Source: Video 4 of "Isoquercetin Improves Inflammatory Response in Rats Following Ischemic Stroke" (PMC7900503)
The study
The authors test isoquercetin, a dietary plant flavonoid, in rat models of ischemic stroke: artery occlusion and reperfusion in rats, and oxygen-glucose deprivation followed by reperfusion (OGD/R) in primary cultures of cortical neurons from day 17-18 Sprague-Dawley rat embryos.

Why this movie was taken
It is one of five time-lapse movies (Movies 1-5) of the cultured neurons during the 24 h after OGD. The groups are control, vehicle (6 h OGD, 24 h reperfusion) and isoquercetin at 20, 40 or 80 µg/ml. The file has no caption or label; if the movies follow that order, this one is OGD/R plus 40 µg/ml isoquercetin, but this is not confirmed. It is a single grey-scale, transmitted-light view with a relief-like look; no fluorescent marker is visible. There are 287 frames; if they span the full 24 h, that is about 5 min per frame (inferred, not stated). No clock or scale bar is visible.

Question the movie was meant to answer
How do the shape and survival of the cultured neurons in this condition behave over the 24 h after OGD?

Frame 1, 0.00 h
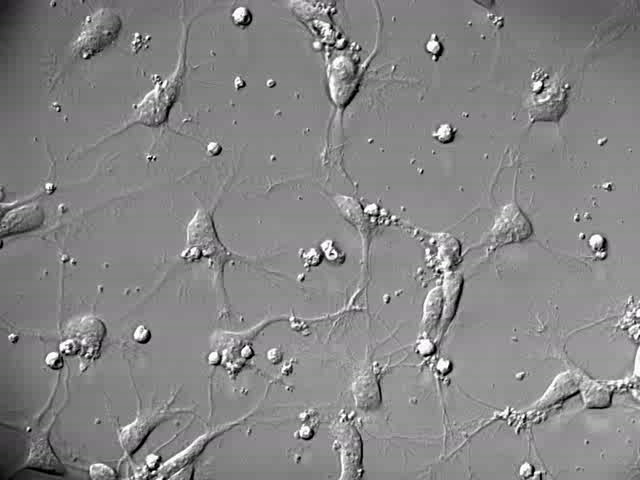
These are cortical neurons from late rat embryos, growing as a sparse, young network. Each soma houses the nucleus and most protein synthesis, while microtubule-filled neurites tipped by actin-rich growth cones reach out for partners. Neurons depend almost wholly on oxidative ATP, much of it spent on the Na+/K+ pump. From other work, oxygen-glucose deprivation stalls that pump, so sodium and calcium flood in and glutamate is released; reperfusion then adds a burst of mitochondrial oxidants. Death can follow over hours, by swelling and lysis or by apoptotic shrinkage and blebbing. Isoquercetin, if present here, would be expected to blunt the oxidative and inflammatory part, and the movie asks whether cells keep their somata and processes through that window.

At the start most neurons look structurally intact: their somata are pyramidal, spindle-shaped or rounded, with defined edges, and their smooth neurites branch into fine, splayed tips, several reaching neighbouring cells. Death has already touched the culture, since compact, highly refractile spheres and clusters of granules lie between cells and against many somata, probably remains of dead neurons, though some could be blebs of the attached cells or debris from plating. Relief contrast shows shape, not viability, so intact cells may still be metabolically injured.

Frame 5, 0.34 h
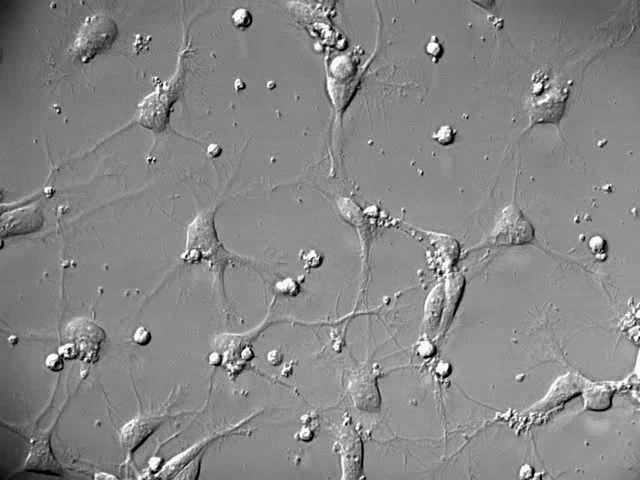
The surviving neurons are actively remodelling their network, which takes ATP, so at least these cells still have working energy metabolism and cytoskeleton. The clearest case is the debris-laden neuron whose long neurite ended in a splayed tip near its neighbour's descending process. That neurite pushes past the process toward the paired somata, mostly by 0.17 h, then changes more slowly. Actin protrusion with microtubules advancing behind it probably drives this, although some of the gain could be a branch swinging round. A granule cluster beneath the neurite shifts the same way, perhaps dragged by a side branch.

Remodelling is not only outgrowth: the uppermost central neuron's two lower processes draw together into one, and a thick process near the bottom now ends in a shorter, redirected tip. A refractile double body drifts and then stops beside neurites, which fits loosely attached remains. No soma visibly lyses or fragments, but 20 minutes is too short to exclude delayed death or credit isoquercetin.

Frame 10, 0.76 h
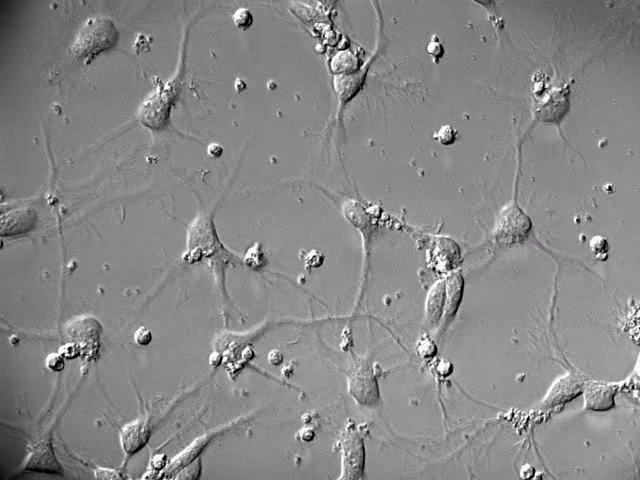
The neurons keep rewiring, with contacts gained and lost within minutes. On the right, two cells build a link from both ends: the triangular neuron sprouts a branch toward the lower neuron at 0.50 h and lengthens it by 0.59 h, while the lower neuron's splayed arbor narrows into a shaft, and by 0.67 h one long process joins them. The triangular neuron's link to the neuron above also consolidates from fine strands into a thicker process, probably by bundling or microtubule invasion.

Other contacts reverse: the uppermost central neuron's single shaft splays by 0.50 h into fine strands reaching the neuron below, while the debris-laden neuron's neurite loses its extension toward the paired somata and now bends below them. Those earlier gains were therefore exploratory, not stable.

The refractile double body moves along a neurite toward the left-central soma, mainly by 0.59 h, suggesting surface traction rather than the loose drift proposed before. Several somata become rounder, perhaps as tension shifts, though early injury remains possible. No soma visibly lyses.

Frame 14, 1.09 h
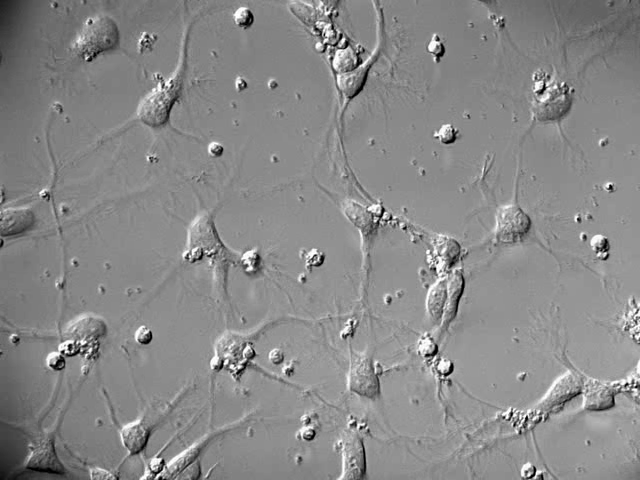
The network is still trading contacts, and no soma visibly lyses or fragments. On the right, the long link between the triangular neuron and the lower neuron comes apart from 0.84 h: the lower neuron again ends in a splayed arbor, and the triangular neuron's branch thins to a thread and falls short by 1.01 h. That link was therefore transient. The triangular neuron's process to the cell above also becomes slimmer by 1.01 h, while a new branched tip forms on its upper side. Shrinkage beside regrowth in one cell suggests redistribution of membrane and cytoskeleton rather than generalized degeneration.

The uppermost central neuron does the opposite: by about 0.92 h its fine strands gather into one smooth process reaching the neuron below, probably by bundling. The debris-laden neuron's upper neurite thins beyond the crossing, while its lower neurite extends toward the bottom cell, mainly by 1.01 h. Such coordinated exchange argues for working motility in these cells, but one field cannot credit it to isoquercetin.

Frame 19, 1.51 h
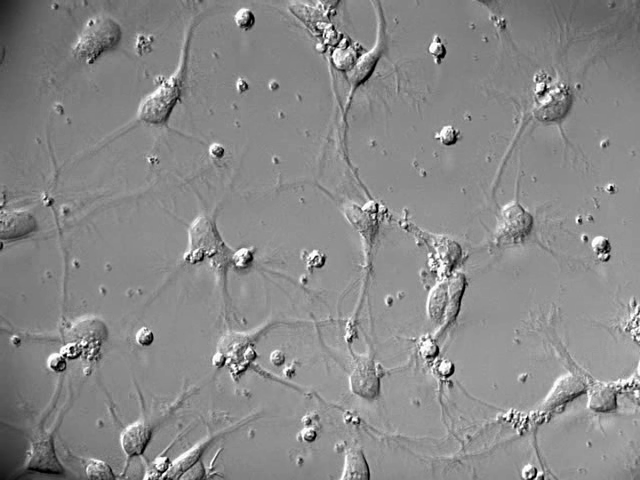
The neurons are still building links and now also moving their cell bodies, so at least these cells keep a working cytoskeleton. The triangular neuron's new branched tip proves productive: it splays by 1.26 h, lengthens as a narrower process through 1.34 and 1.43 h, and reaches the soma above by 1.51 h, giving the pair a second link beside the older slim one. Growth-cone advance with microtubules following fits this; contact alone does not show a synapse.

The uppermost central soma had overlapped a second, rounder soma beside the debris. It becomes spindle-shaped and slides away from that partner up its right-hand process, mainly by 1.34 h, leaving a thin stalk below. Actomyosin pulling or process tension probably drives this, rather than shrinkage from injury. The bottom central soma also draws away from the debris at its tip.

The shaft bundled earlier below the uppermost neuron holds as one smooth process to the cell below, with finer strands diverging beside it, so bundling can outlast the soma's movement. No soma visibly lyses or fragments.

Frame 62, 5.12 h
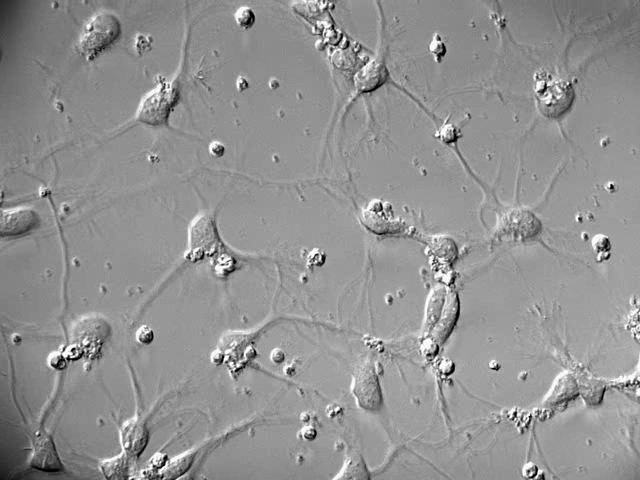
The surviving neurons still build long links hours into the recording, which argues against early energy collapse in these cells. The uppermost central neuron puts out a branching process from its lower right side, visible by 4.20 h, and by 4.95 h this reaches out to the upper right neuron while the triangular neuron raises a splayed process toward it. By 5.12 h the contact has switched, and a straight link joins the uppermost and triangular neurons. Both sides probably contributed, with growth-cone contact followed by tension and bundling. The link passes a previously isolated refractile sphere, which may have offered a foothold.

The triangular soma spreads wider from about 4.2 h as processes fan from its upper edge, more consistent with cytoskeletal pull than shrinkage. The upper central neuron, just below the uppermost one, has lost its stout upper and lower connections by 3.61 h and lies along its bridge to the debris-bearing soma on top of the pair, so it has reoriented rather than visibly degenerated. No soma clearly lyses or fragments in the sampled frames; delayed death remains open.

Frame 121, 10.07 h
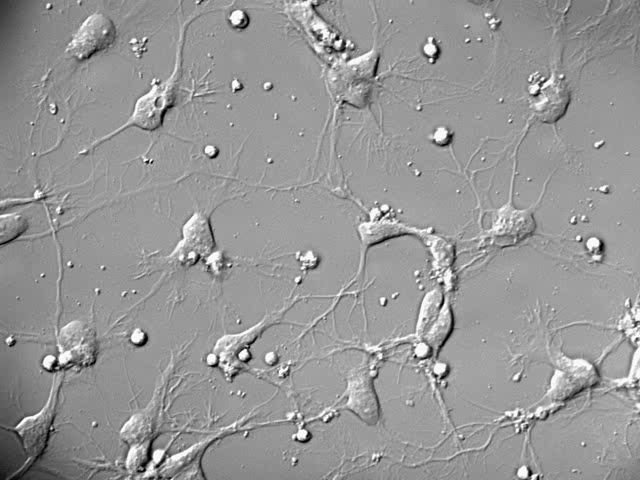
Neurons go on breaking and rebuilding links and now shift whole cell bodies, with no clear soma lysis in the sampled frames, which fits sustained motility rather than synchronous delayed death. The link between the uppermost and triangular neurons thins by 5.45 h and has parted by about 5.8 h, so the proposed tension and bundling held it for under an hour. Meanwhile the uppermost soma slides down its descending process, then returns to its fork by 7.13 h.

The lower right neuron's lower lobe is a second soma: from about 8.8 to 9.8 h it moves up against its neighbour into a broad process, and the cell then sends an arching process to the debris cluster. A soma moving into its own leading process is probable. The bottom central soma slips out of view by about 6 h while its process tip stays smooth and visible, so it moved rather than died in view.

The debris-laden neuron builds a branched arbor that meets the upper central neuron's descending process. The upper left spindle neuron has shortened one process; hollows in its soma could be vacuoles or overlying debris. Sharper focus near the substrate from about 7.4 h exaggerates the gain in fine neurites.

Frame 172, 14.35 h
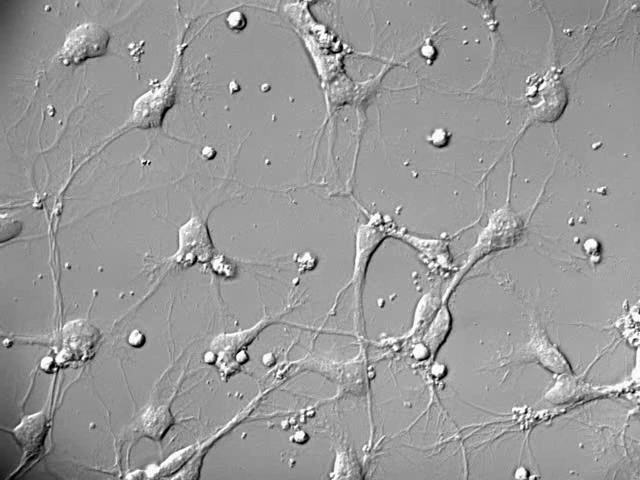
Fourteen hours in, the neurons still generate force and build thick processes, which argues against progressive energy failure in these cells. The triangular neuron's thin strands toward the paired somata become a stout process between 12.84 and 13.43 h, and its soma is drawn out toward that link, probably by bundling, microtubule filling and tension. The debris-bearing soma has meanwhile swung off the top of the pair, between about 11.6 and 12.8 h, still bridged to the upper central neuron, whose lower processes realign into a thick, straight descending shaft by 14.18 h.

The second soma of the lower right pair emerges from against its neighbour between about 10.7 and 11.2 h as a separate elongated body with a fan-shaped front. Both bodies were already there, so this is a cell moving past its neighbour, not a division. The upper left spindle neuron has regrown its shortened process and lost its hollows, which weighs against lasting vacuolar injury.

A soma comes back into view at the bottom edge by about 12.5 h behind its advancing process, probably the one that had slipped out. No soma clearly lyses or fragments.

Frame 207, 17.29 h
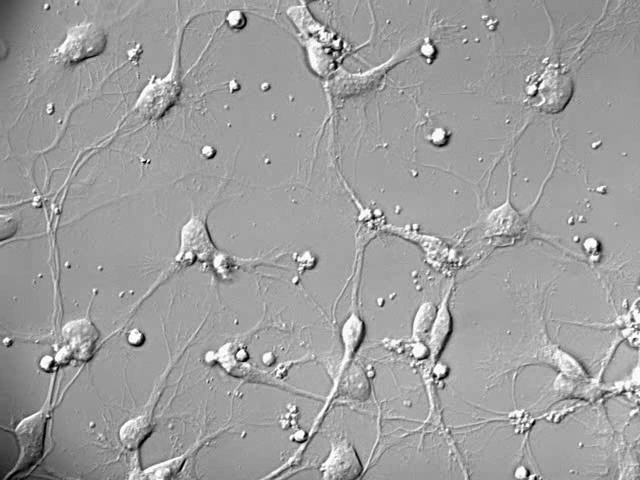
A neuron is now moving its whole cell body, which takes sustained motor force and argues against energy failure in this cell. The upper central soma leaves the debris cluster at its bend and slides down the shaft built earlier as a compact spindle, fastest between 15.94 and 16.4 h, when it covers about one soma length in half an hour, then more slowly toward the rounded soma below. In migrating neurons, dynein pulls the nucleus along microtubules and actomyosin contraction helps push it (PMC7490296), and that probably happens here, though pull from neighbours could contribute. The debris-bearing soma at the far end of its bridge stays put, so only one of the two cells has moved.

The triangular neuron loses its stout link to the paired somata between 16.36 and 16.70 h and rounds up with a ruffled edge, more like retraction than death. The pair's upper process then joins the debris-bearing soma. The debris-laden neuron swaps its upper neurite for a lower one by 16.95 h, and the two overlapped uppermost somata draw apart from about 15.5 h. No soma visibly lyses.

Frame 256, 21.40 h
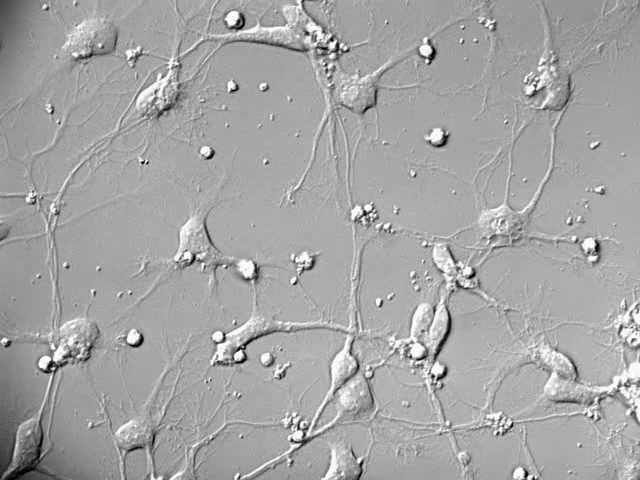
The debris-laden neuron keeps switching between processes, which takes working actin, microtubules and ATP 21 hours in. Its upper neurite reaches the left-central neuron's process by about 18.5 h, weakens by 20.2 h as a lower neurite thickens, then returns with a splayed growth cone by 20.64 h. A side branch then sprouts from its bend, contacts the long shaft by 21.23 h and thickens, while the upper neurite thins, the lower one disappears and the soma stretches toward the new branch. Growth of one branch while siblings withdraw is common in neurons, perhaps through competition for tubulin (PMC3911915). As the upper neurite returns, the refractile double body moves outward from the left-central soma.

The spindle soma slides past the rounded soma by about 18.2 h, stays beyond it until 19.7 h, then backs up the shaft over somewhat under half of that advance, so its migration is not one-way. The debris-bearing soma becomes a compact oval and by about 21 h its process joins the lower right cell's fan. The uppermost two somata have clearly parted, and the left one sends a stout arm to the upper left neuron by 19.89 h. No soma visibly lyses.

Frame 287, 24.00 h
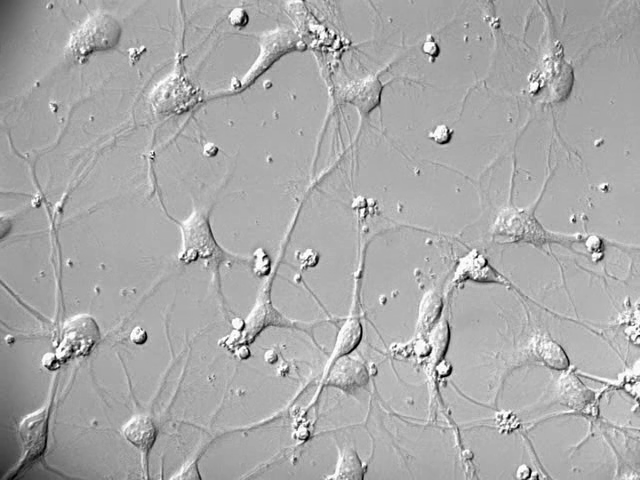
The debris-laden neuron changes course again, so the side branch it favoured at 21.40 h was not exclusive. That branch thins by 22.83 h as the upper neurite regrows; its splayed growth cone probes past the refractile body while a second cone advances from the processes descending from the upper cells, and the two meet at about 23.4 h. The joined process thickens by 24.00 h, probably through bundling and microtubule filling, and the side branch persists and thickens again.

The left uppermost neuron sprouts a new branch from its soma at about 22.8 h, which contacts the upper left neuron by 23.24 h; the new branch thickens as the older arm thins, and the upper left neuron rounds up. That neuron's own process reaches the left-central neuron by 23.92 h. The spindle soma backs further up its shaft, and the adjoining lower right cells part.

The oval soma beside the pair flattens from about 22.4 h and loses its smooth outline by 23.08 h, becoming a debris-covered triangular body. It keeps two processes, one of which thickens, so stretching beneath debris is likelier than death, but local death cannot be excluded. Elsewhere, neurons finish the 24 h with defined somata and active processes.

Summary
Cortical neurons explore with actin-rich growth cones, stabilize chosen processes with microtubules and move somata by motor-driven traction, all at the cost of ATP. Here they remodel throughout 24 h. In the first 1.5 h, neurites join and part within minutes. By 5.12 h a straight link joins the uppermost central and triangular neurons, but it parts by about 5.8 h. Cell bodies move too: two overlapped uppermost somata shift against each other and separate for good after about 15.5 h, and a lower right soma moves past its neighbour between about 8.8 and 11.2 h. Near 16-17 h the upper central soma slides down its shaft, passes the rounded soma by about 18.2 h, then backs up from 19.7 h to the end. The debris-laden neuron alternates between branches, favours one at 21.40 h, then regrows another that meets a process from the upper cells at about 23.4 h. One oval soma loses its smooth outline by 23.08 h but keeps its processes. Most others remain defined and connected.

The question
The movie answers partly. Most neurons followed keep bounded somata and branched neurites from 0.00 to 24.00 h; shape changes through retraction, regrowth and migration, and no soma clearly lyses or fragments in the sampled frames. The 5.12, 17.29 and 24.00 h frames show this best. What death looks like in this system is visible in the study's other movies. In Movie 2, vehicle if the order holds, several neurons collapse into granular masses or swollen discs with refractile cores, some only after 14-20 h, so delayed death is readily seen there and not here. In Movie 5 two neurons turn granular within 3 h. Movie 1, the likely control, has a much denser neurite network than this field, so survival here is not full normality; some loss before recording or a sparser field could explain that. Doubt remains over the debris-covered body beside the paired somata and over cells crossing the field edge. The contrast with Movie 2 is what protection would predict, but without labels, a viability marker or replicate fields it cannot be called an effect of isoquercetin, and one field cannot give a survival rate.

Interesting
First, the upper central soma travels as a compact spindle along a preformed shaft, passes another soma and later retraces part of its path. This could be retained migratory behaviour or tension between neighbours; both internal motors and forces from neighbouring cells act on migrating neurons (PMC7490296). The movement is clear, its mechanism a guess. Nuclear and centrosome labels, with dynein or myosin II inhibition, would test it.

Second, a refractile double body travels along a neurite to the left-central soma by 1.09 h, stays near it for hours, then moves back out between about 20.5 and 21.4 h, just as the debris-laden neuron's growth cone arrives there. Neurons may move remains on their surface through actin-coupled adhesion. I am fairly sure of both movements, but not of which cell pulls it outward. Annexin V-labelled debris or coated beads, with actin inhibitors, would test it.

Third, even conspicuous links dissolve: the one present at 5.12 h lasted under an hour, and the triangular neuron's stout link to the pair, built by 13.43 h, was gone by 16.70 h, so thickness does not predict permanence. They may lack synaptic or adhesive stabilization; confidence is moderate. Live tubulin and synaptic markers, with link lifetimes compared across treatments, would test it.

